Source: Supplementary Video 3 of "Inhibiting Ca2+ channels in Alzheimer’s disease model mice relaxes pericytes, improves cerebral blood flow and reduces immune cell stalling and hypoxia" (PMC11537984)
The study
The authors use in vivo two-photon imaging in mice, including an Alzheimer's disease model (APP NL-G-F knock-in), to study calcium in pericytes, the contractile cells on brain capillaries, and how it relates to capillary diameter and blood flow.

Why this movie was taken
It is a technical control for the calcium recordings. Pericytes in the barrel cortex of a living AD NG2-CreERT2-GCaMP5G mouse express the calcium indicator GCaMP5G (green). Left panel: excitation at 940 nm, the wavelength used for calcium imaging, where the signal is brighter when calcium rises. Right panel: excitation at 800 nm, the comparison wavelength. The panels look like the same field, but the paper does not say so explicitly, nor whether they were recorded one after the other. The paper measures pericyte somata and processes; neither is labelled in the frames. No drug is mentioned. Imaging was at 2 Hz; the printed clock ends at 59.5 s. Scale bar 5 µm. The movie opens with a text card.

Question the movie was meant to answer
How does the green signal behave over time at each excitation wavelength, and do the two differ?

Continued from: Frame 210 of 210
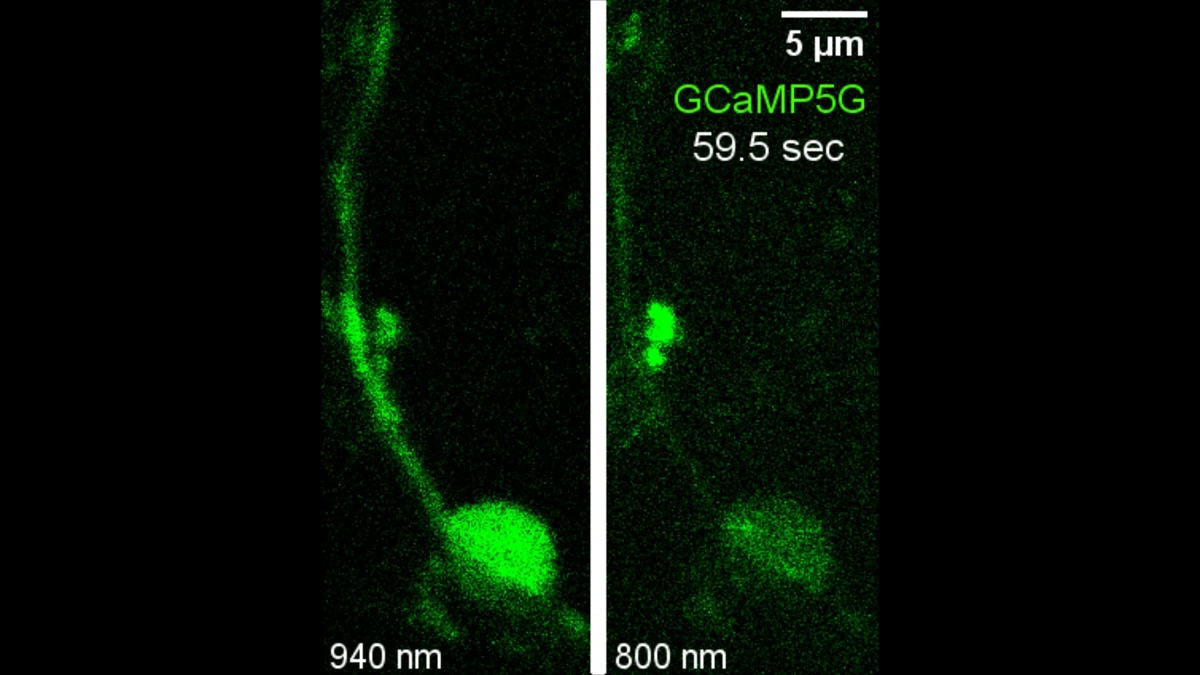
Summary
Pericytes use calcium to drive actomyosin contraction, and so can help set capillary diameter. In this AD-model pericyte, GCaMP5G at 940 nm reports repeated calcium rises for 59.5 s with no stated stimulus. The long process flashed within the first second and faded by 2.5 s, and further flashes followed every few seconds in different places. Near 15 s the soma fell while the bend flashed, then the soma refilled by 17.5 s. It fell again by 28.0 s, and almost the whole visible cell rose by 29.0 s. Later rises were more local: the outer process at 33.5 s, the bend and mid-process at 37.5 s, and a longer mid-process rise from about 42 to 49 s. The process stretch toward the soma was bright again at 59.5 s.

The process mostly produced transients of one to two seconds, while the soma held plateaus with reversible falls. Entry or store release probably drives the rises and pumps the falls, but the movie cannot separate these sources. Neither contraction nor blood flow is visible.

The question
The movie answers with a clear qualitative difference. At 940 nm, GCaMP5G rises and falls repeatedly in different parts of the pericyte, two- to threefold in the process: the bend is bright at 15.0 s (frame 121), the outer process at 33.5 s (frame 158), and the stretch toward the soma at 59.5 s (frame 210). At 800 nm, no flash of that kind appears at any time, so the difference does not depend on the two recordings being simultaneous. The detectable soma is the better test: its unsaturated edge is about 60% brighter at 940 nm in its high periods than in its low ones, while its 800 nm signal differs by less than about 1%. The 800 nm signal does dim by about a tenth in the first second and the soma fades by about another tenth over the minute. These changes do not follow the later calcium swings and fit bleaching, settling or slight focus drift. Small movements shared within the 800 nm panel are not clearly repeated in the 940 nm panel, which hints at separate recordings. Saturation of the soma at 940 nm, a faint process at 800 nm and a single cell still limit the result. It supports little calcium sensitivity at 800 nm, but does not prove none.

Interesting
1. The soma rose and fell together with the process stretch beside it and a second process on its far side, but not with the middle or outer process. The mid-process led the soma in some events (28.5, 37.5 and 42.0 s), yet the soma fell after others (5.5, 12.0 and 25.0 s), so no consistent order links them. Confidence: moderate that they are separate compartments, low for the cause. Asynchronous soma and process signals are known in capillary pericytes of healthy mice (PMC8294852), so this need not reflect disease. Faster line scans, with separate block of voltage-gated channels, Orai channels and store release, would test how the regions are coupled.

2. The soma held calcium for longer than the process, suggesting different entry or removal. Confidence: moderate for the different time courses, low for the cause, because the indicator is slow and the soma nearly saturates. Lower-gain recording with a faster, lower-affinity indicator would help; wild-type littermates would show whether this relates to disease.

3. The compact body beside the process was brighter at 800 nm and did not follow the transients. It may be lipofuscin in a lysosome. One study of mouse cortex found lysosomal autofluorescence in glia and endothelium but not in pericytes (PMC10067636), so it may belong to a neighbouring cell. Indicator in an acidic compartment is the alternative. Confidence: moderate that it is not a calcium hotspot, low for its identity. Emission spectra, indicator-free mice and lysosomal labelling would distinguish these.

